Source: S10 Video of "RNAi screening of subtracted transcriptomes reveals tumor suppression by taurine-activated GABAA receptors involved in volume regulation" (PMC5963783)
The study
The authors screen shRNA libraries in mouse embryonic fibroblasts (MEFs) for genes that restrain growth without anchorage, and test what taurine and GABA A receptors do to cell volume and proliferation.

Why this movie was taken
It is one of a set comparing MEF genotypes and drug treatments. These are DKO RASV12 p53kd MEFs: they lack Rb and p107, express oncogenic RASV12, have p53 knocked down, and can proliferate without anchorage. They were isolated from methylcellulose (non-adherent culture) and exposed to taurine (500 µM in the figure legends; the methods print 500 mM). The methods describe cells on poly-D-lysine-coated coverslips, loaded with calcein-AM, a green dye that fills the cytosol, and continuously perfused with isosmotic solution. Single panel, fluorescence time-lapse. Images were taken every 25 s; 118 frames would be about 49 min if every image is kept. No clock or scale bar is visible in the frames supplied, and the moment taurine arrives is not stated.

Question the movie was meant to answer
Does the shape of these cells, or the distribution of their dye-filled volume, change during taurine exposure or not?

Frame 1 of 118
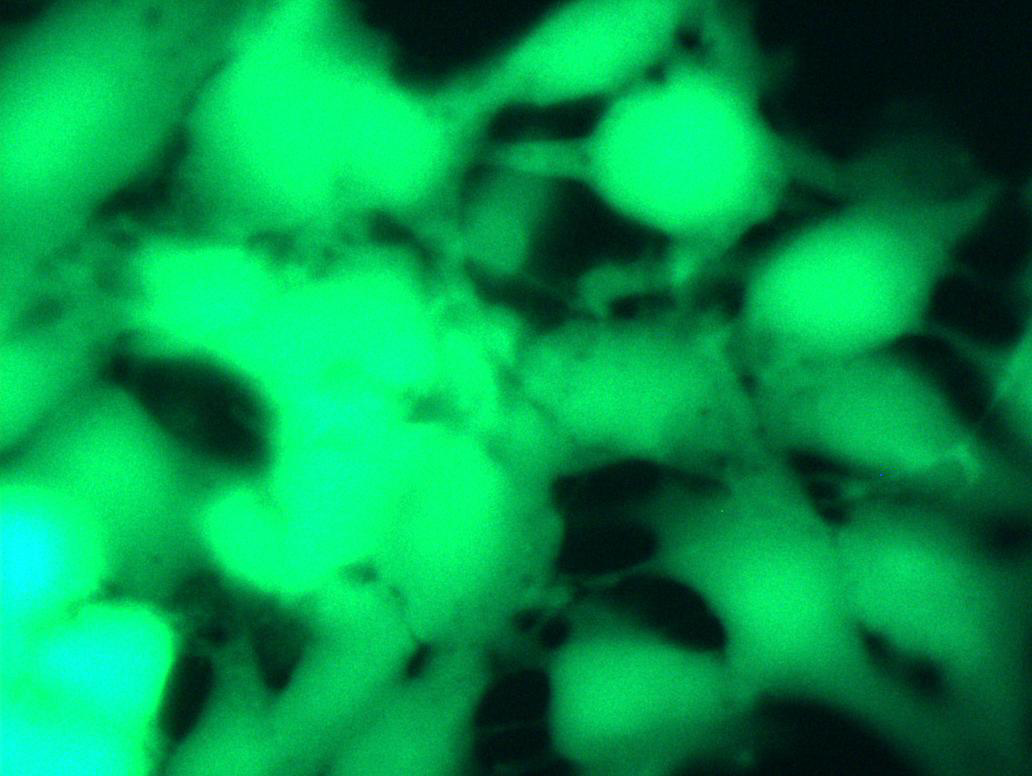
These fibroblasts have lost Rb and p107, carry RASV12 and have p53 knocked down, so they can proliferate without the adhesion signals normal MEFs need. Their volume depends on osmotic balance: water follows ions and organic osmolytes such as taurine across the membrane. Taurine can also activate GABA A receptors, which are chloride channels, and chloride can flow either way depending on its gradient and the membrane potential. The experiment asks whether taurine in isosmotic medium disturbs this balance enough to reshape the cells.

The cells are alive with intact membranes, since esterases have released calcein and the cytosol retains it. Although they came from non-adherent culture, most have attached and spread into polygonal or spindle forms, with thin processes bridging the cell-free gaps. One cell is rounded and very bright but still tethered by several processes; it may be preparing to divide or simply be poorly spread. Other cells crowd into a bright, apparently piled-up cluster, consistent with weak contact inhibition. Brightness here mixes cell thickness with dye loading, and near-saturated cells could hide small volume changes, so outlines, processes and gaps are the safer baseline. Whether taurine has already arrived cannot be told from this frame.

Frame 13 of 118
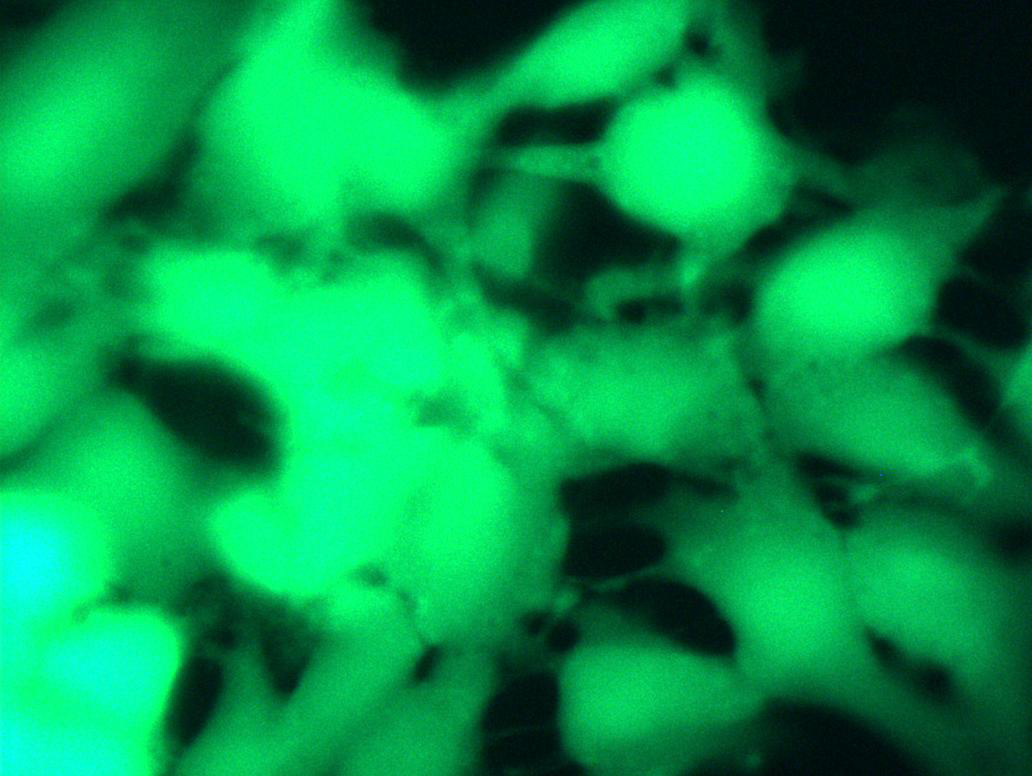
The cells hold their volume and shape over these roughly 5 min (if every image was kept), so the ion and osmolyte fluxes that set cell water appear close to balanced, within what outlines can show. The whole field shifts together, which is stage or focus drift rather than migration. Allowing for that, the spread cells keep their outlines, the cell-free gaps neither widen nor close, and the fine processes stay connected without retracting or beading. Calcein shows no general loss, so membranes remain intact.

The rounded cell stays tethered and neither elongates, furrows nor flattens. That leaves mitotic rounding and poor spreading equally open, since mitosis can outlast this interval.

If taurine is already present, it has caused no obvious rapid swelling or shrinkage. Any chloride flux through GABA A receptors would then be small, compensated or absent. If taurine has not arrived, this is simply a stable baseline. Small changes in cell height could still go unseen in the brightest cells.

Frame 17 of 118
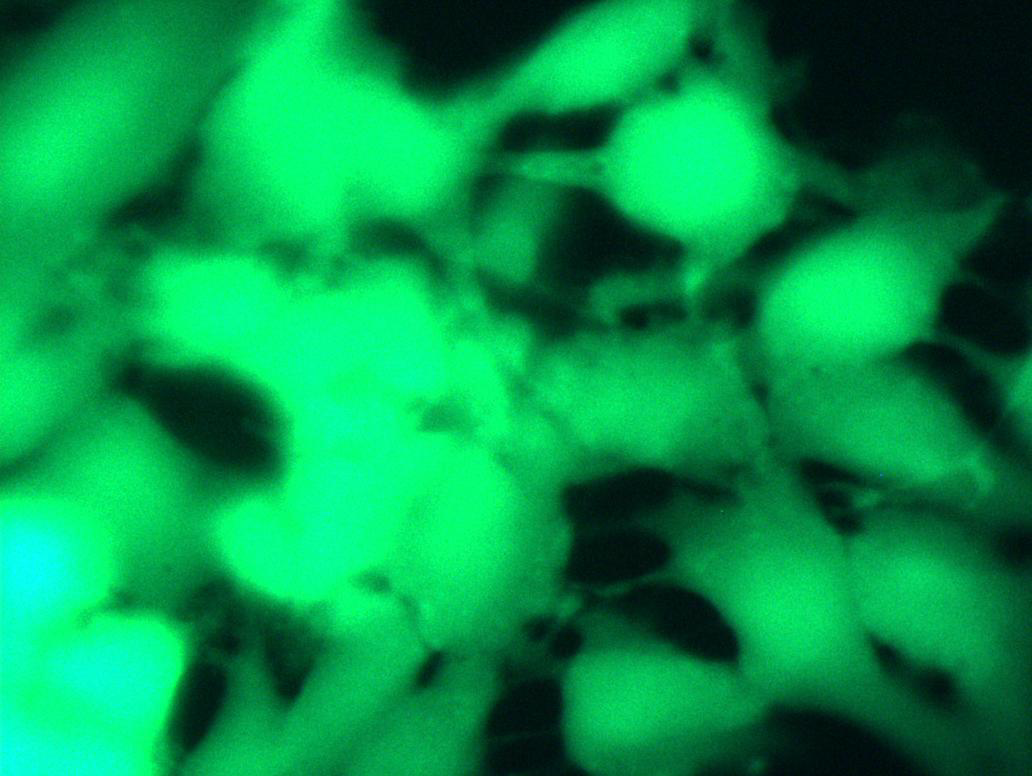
The cells did not visibly change volume or shape over these four intervals (about 100 s if every image was kept). The rounded cell stays round and tethered, its neighbours keep their outlines, and the fine processes and cell-free gaps persist. The small common displacement is again drift, not migration.

Water crosses cell membranes within seconds to minutes, so a large osmotic imbalance should already show as swelling or shrinkage. At 500 µM, taurine adds only about 0.5 mOsm, too little to move much water directly. Any effect would more likely come through chloride channels or slow uptake by the taurine transporter, both of which these cells could offset with other ion fluxes. If 500 mM had been added on top of normal saline, marked shrinkage would be expected, and none is seen. All this applies only if taurine has arrived; otherwise the baseline simply continues.

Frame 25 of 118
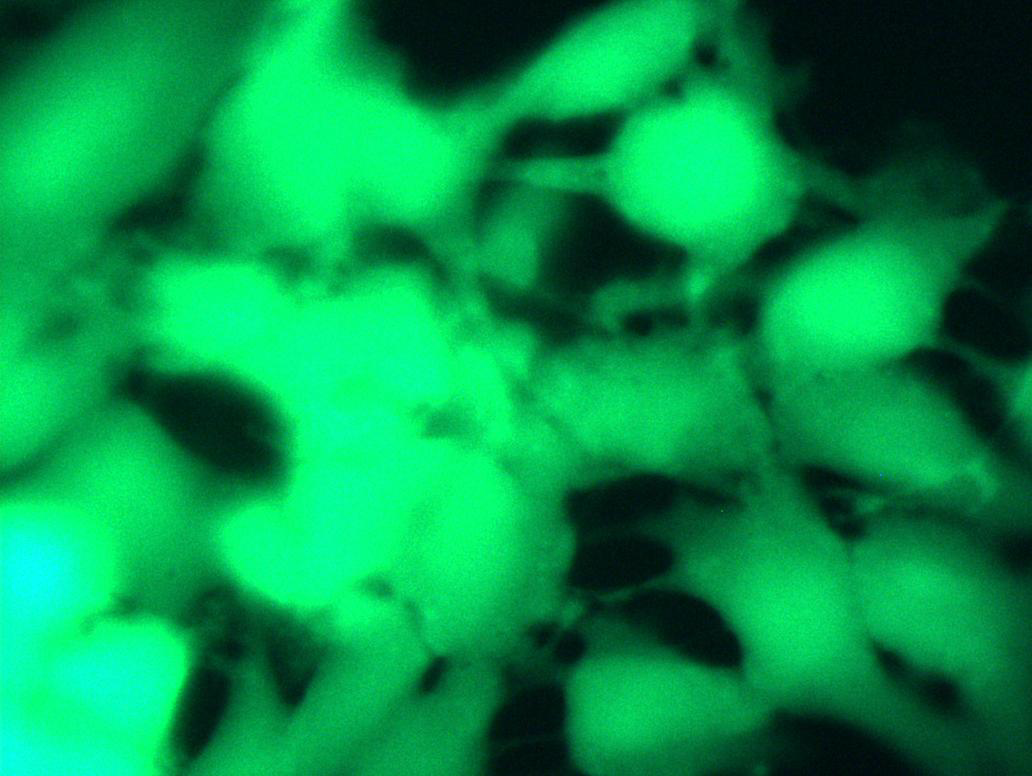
The cells still hold their volume and shape over these eight intervals (about 3 min if every image was kept), extending the steady state to roughly 10 min from the start. Apart from a small common drift, the spread cells keep their outlines, and the narrow gaps between them neither open, as shrinkage would make them, nor close, as swelling would.

The rounded cell keeps its diameter and its tethers and shows no blebs or furrow, so its cortical tension and internal pressure are probably in balance. This still does not separate mitotic rounding from poor spreading. Its fine processes also persist without visible beading or retraction, which argues against abrupt cytoskeletal collapse.

Calcein shows no redistribution or clear loss, so membranes remain intact. A brief transport imbalance that the cells corrected between images, or a small change in height, could be missed. With taurine's arrival still unknown, this steadiness cannot yet be called insensitivity to it.

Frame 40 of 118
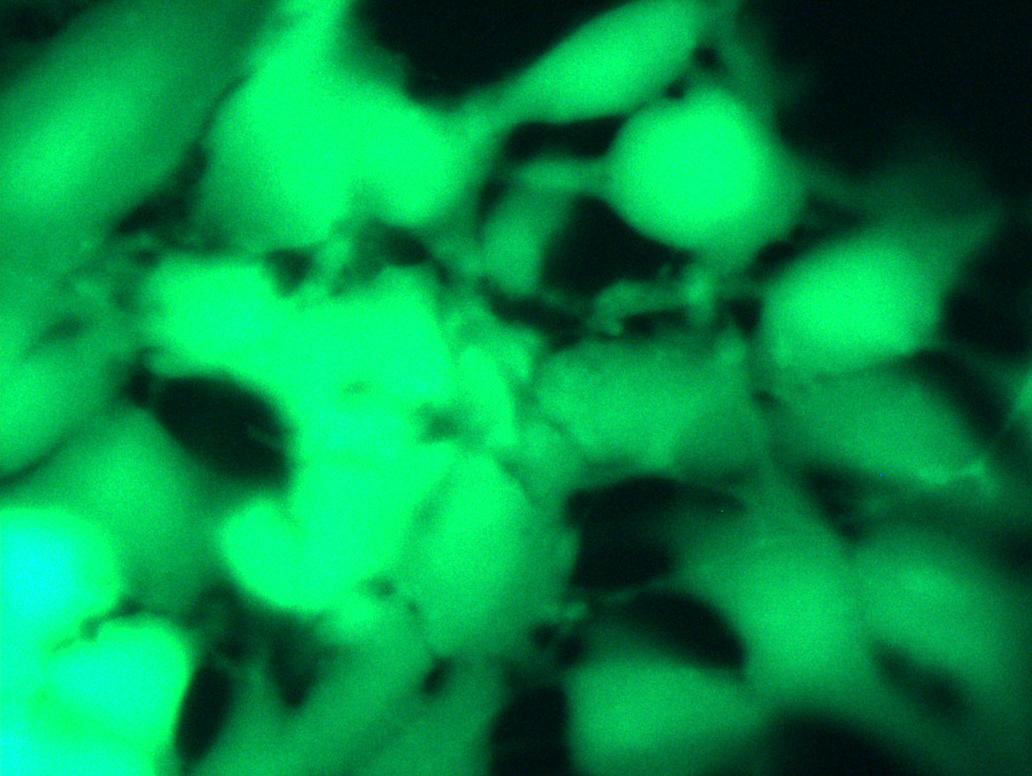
The cells still show no clear change in volume or shape after 15 more intervals (about 6 min, or 16 min from the start, if every image was kept). The focal plane changes abruptly between frames 29 and 30, probably moving up. The bright cluster then resolves into separate rounded cell bodies with clefts between them, while the thin bridges across the gaps blur or vanish. Sharpening and blurring happen together and then hold, so neither retraction of the processes nor shrinkage opening the clefts is needed to explain them.

The new plane supports the earlier reading that the cluster is piled up: its cells rise above the flat, substrate-attached ones, as weak contact inhibition would allow. The rounded cell's outline narrows by about 6% at the same step, as a higher section through a domed cell would, then stays constant. It keeps one broad tether and does not furrow.

Calcein stays in the cells. If taurine is present, no sustained swelling or shrinkage is apparent, though small volume changes cannot be compared across the focus step.

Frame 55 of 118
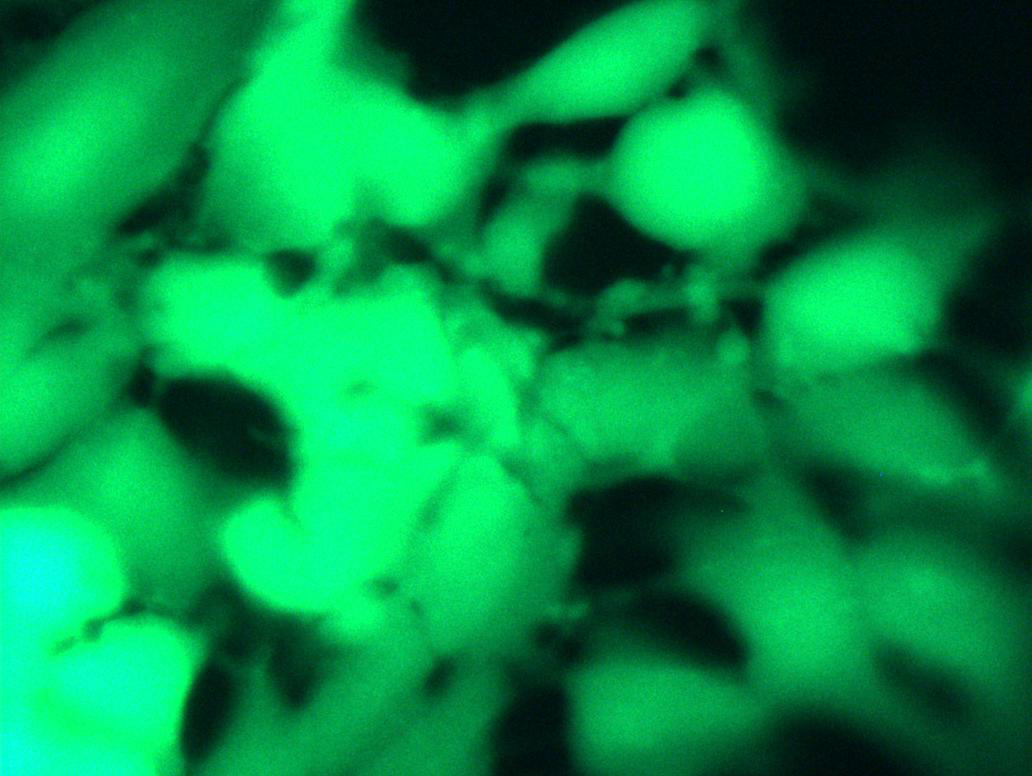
The cells show no swelling or shrinkage that can be told from focus over these 15 intervals (about 6 min, or 22 min from the start, if every image was kept). The focal plane is not constant: the attached layer slowly loses sharpness while the piled-up cells sharpen slightly, so it is probably still climbing. The piled-up cells keep their lobes and clefts, the gap beside them stays about the same size, and the rounded cell's outline narrows only by about 2%, without furrowing.

The rounded cell's broad tether fades, and small round beads filled with calcein become clearer on and beside the strand below it. This could be slow local remodelling of actin-based contacts, but a higher plane would blur the tether and sharpen overlying beads together, so focus is the simpler reading.

No transient swelling and recovery appears either, as regulatory volume decrease would give in other cells. If taurine is present, its osmotic and chloride effects are too small or too well compensated to show in outlines.

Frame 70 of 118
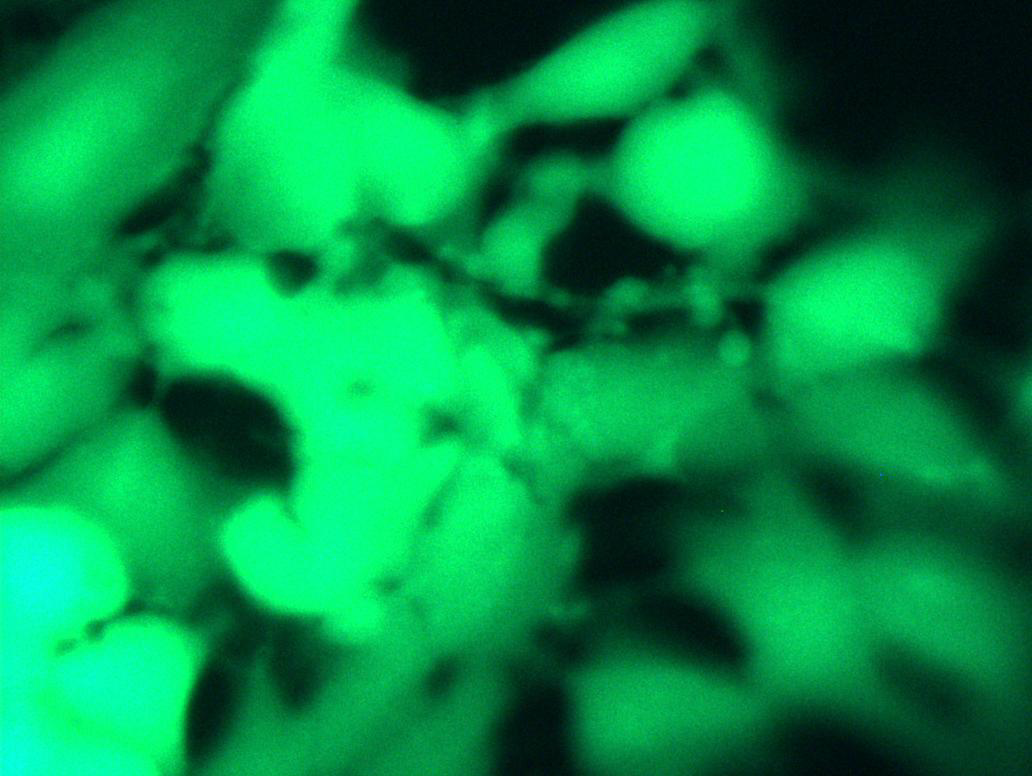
The cells hold their overall volume over these 15 intervals (about 6 min, or 29 min from the start, if every image was kept), while the attached layer goes on blurring as the focal plane slowly climbs. The rounded cell does not furrow, and the few percent by which its outline narrows fits a higher section through a dome. The piled-up cells keep their lobes.

Between that cluster and the cell above it, the narrow cleft gradually becomes darker and more continuous. Beside the rounded cell, the small cell or thick process resolves into two more distinct lobes and brightens, while the flat cells dim slightly. It may be rounding up and gathering cytosol, or simply coming into focus; the two cannot be separated at a changing plane. The beads below the rounded cell also stand out more, without enlarging.

The gradual, local change does not resemble an abrupt osmotic response. If taurine is present, any chloride or osmolyte flux leaves whole-cell volume without a visible imbalance, although small height changes in the brightest cells remain undetectable.

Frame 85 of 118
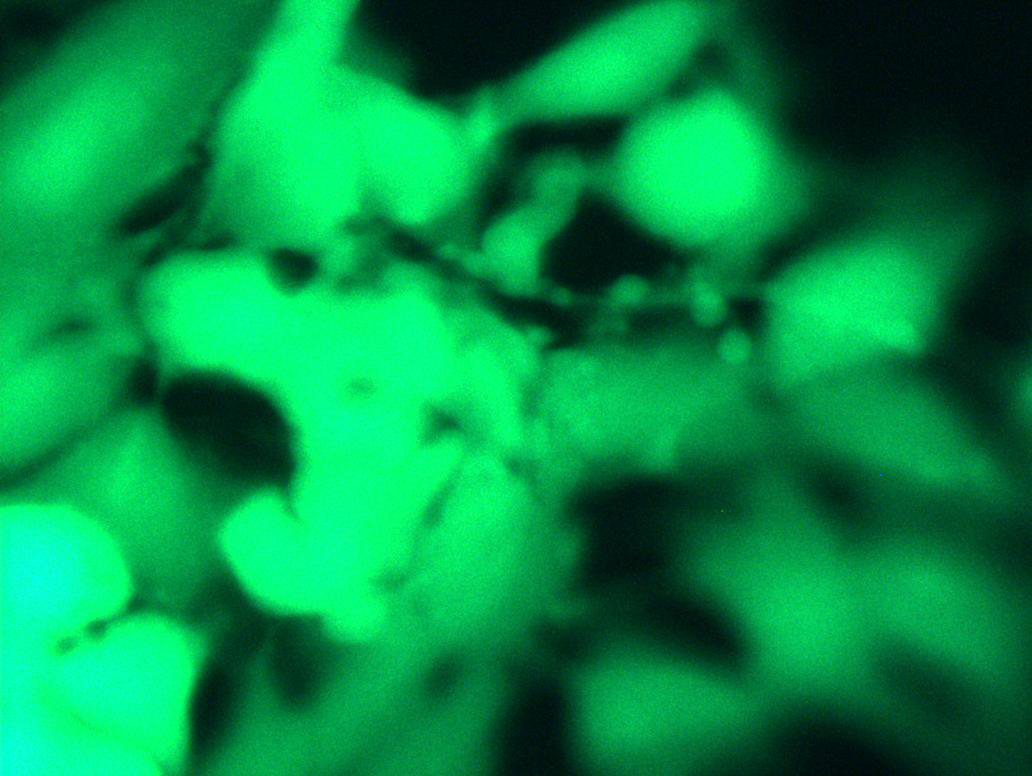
The cells again show no clear change in volume over these 15 intervals (about 6 min, or 35 min from the start, if every image was kept), as the focal plane keeps climbing slowly. The attached cells blur further, the rounded cell's outline narrows by about 2% without furrowing, and the piled-up cells and the gaps beside them keep their size.

Along the thin strand below the rounded cell, the calcein-filled beads become rounder and more distinct, but they do not grow. Their steady diameter and sharper edges suggest existing structures above the substrate coming into focus, rather than cytosol newly gathering into beads. In the large cell above the cluster, the notch in its lower edge fades and its two lobes look more separate, which could be margin remodelling, overlap of two cells or focus.

The lower of the two brightest cells beside the cluster edges slightly further into the gap at its lower flank. This may be a slow local protrusion or an overhanging part of the cell; its neighbours do not do the same. If taurine is present, there is no general swelling or shrinkage.

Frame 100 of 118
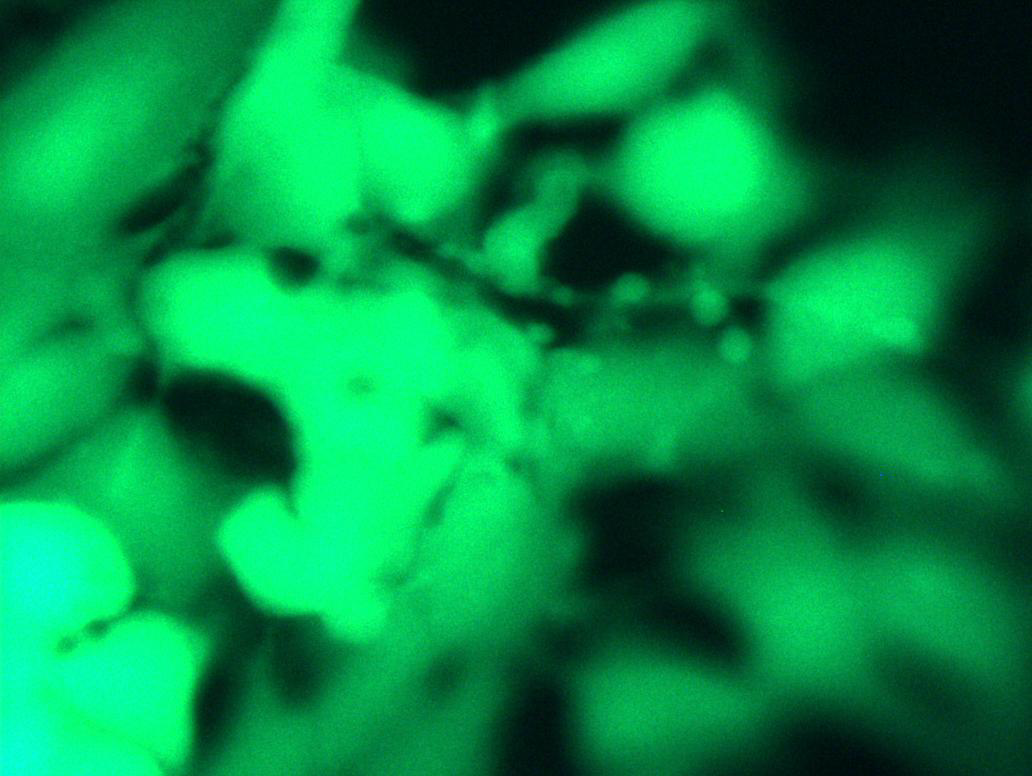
The cells show no clear change in volume over these 15 intervals (about 6 min, or 41 min from the start, if every image was kept). The rounded cell does not furrow, and its slightly narrower outline matches the continued blurring of the attached layer as focus climbs. The piled-up cells keep their lobes and the gaps beside them.

The beaded strand below the rounded cell persists. Its calcein-filled swellings keep nearly the same positions and size, without merging, detaching or emptying. Beads along the cleft above the cluster become slightly more distinct, as does fine texture in the cluster's lower lobe. Because both sharpen together, slow focus drift explains this better than new bead formation. Stable beads would fit thin processes, or small blebs that are not being inflated.

The lower flank of the lower bright cell beside the cluster continues to creep into the gap, by a few percent of the rounded cell's diameter. If taurine is present, the cells show neither a delayed general volume response nor a proven loss of processes, although small height changes remain undetectable.

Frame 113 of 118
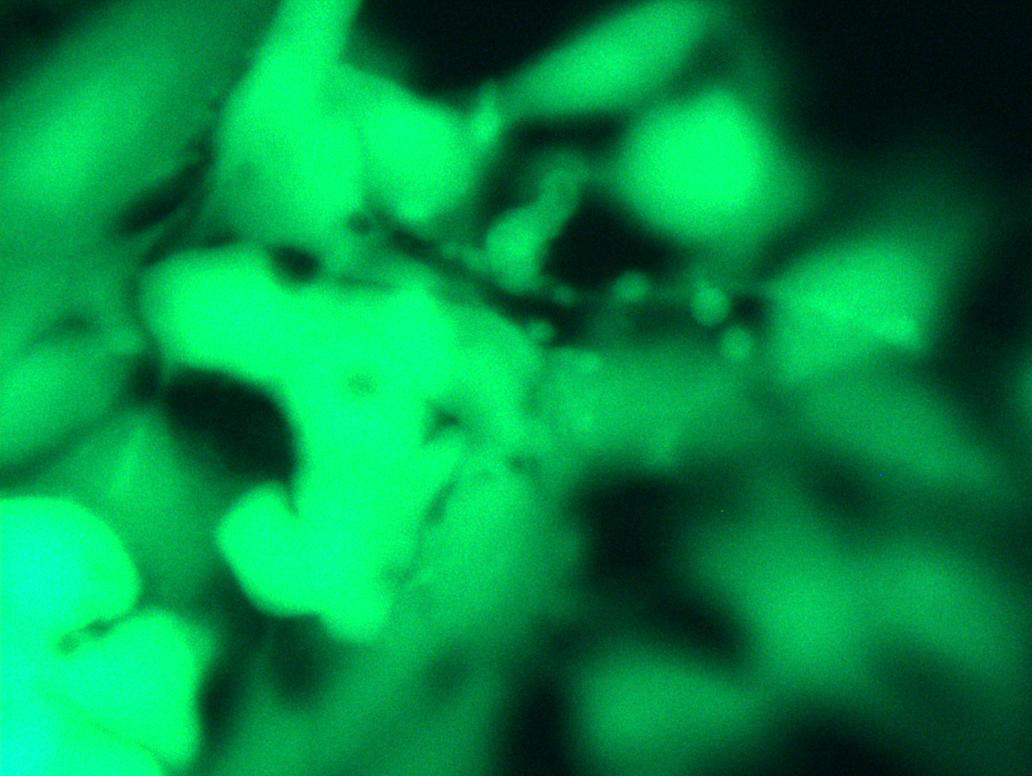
The cells still show no general change in volume over these 13 intervals (about 5 min, or 47 min from the start, if every image was kept). The rounded cell does not furrow; its outline narrows a little more as the focal plane continues to climb, with a small extra shift near frame 110. The piled-up cells keep their lobes and the gap beside them.

The beads on the strand below the rounded cell stay in place and keep nearly the same size, with calcein brightest in their centres, as solid cytosol-filled swellings or blebs would look. Boundaries between the cells above the cluster sharpen too, as expected from the higher plane.

The two brightest cells beside the cluster extend outward slightly, most clearly at the lower flank of the lower one, which advances by about 4% of the rounded cell's diameter in this interval. Their neighbours do not, so this is a local protrusion, or an overhanging flank coming into focus, and not a population-wide osmotic response. If taurine is present, no clear volume response has emerged.

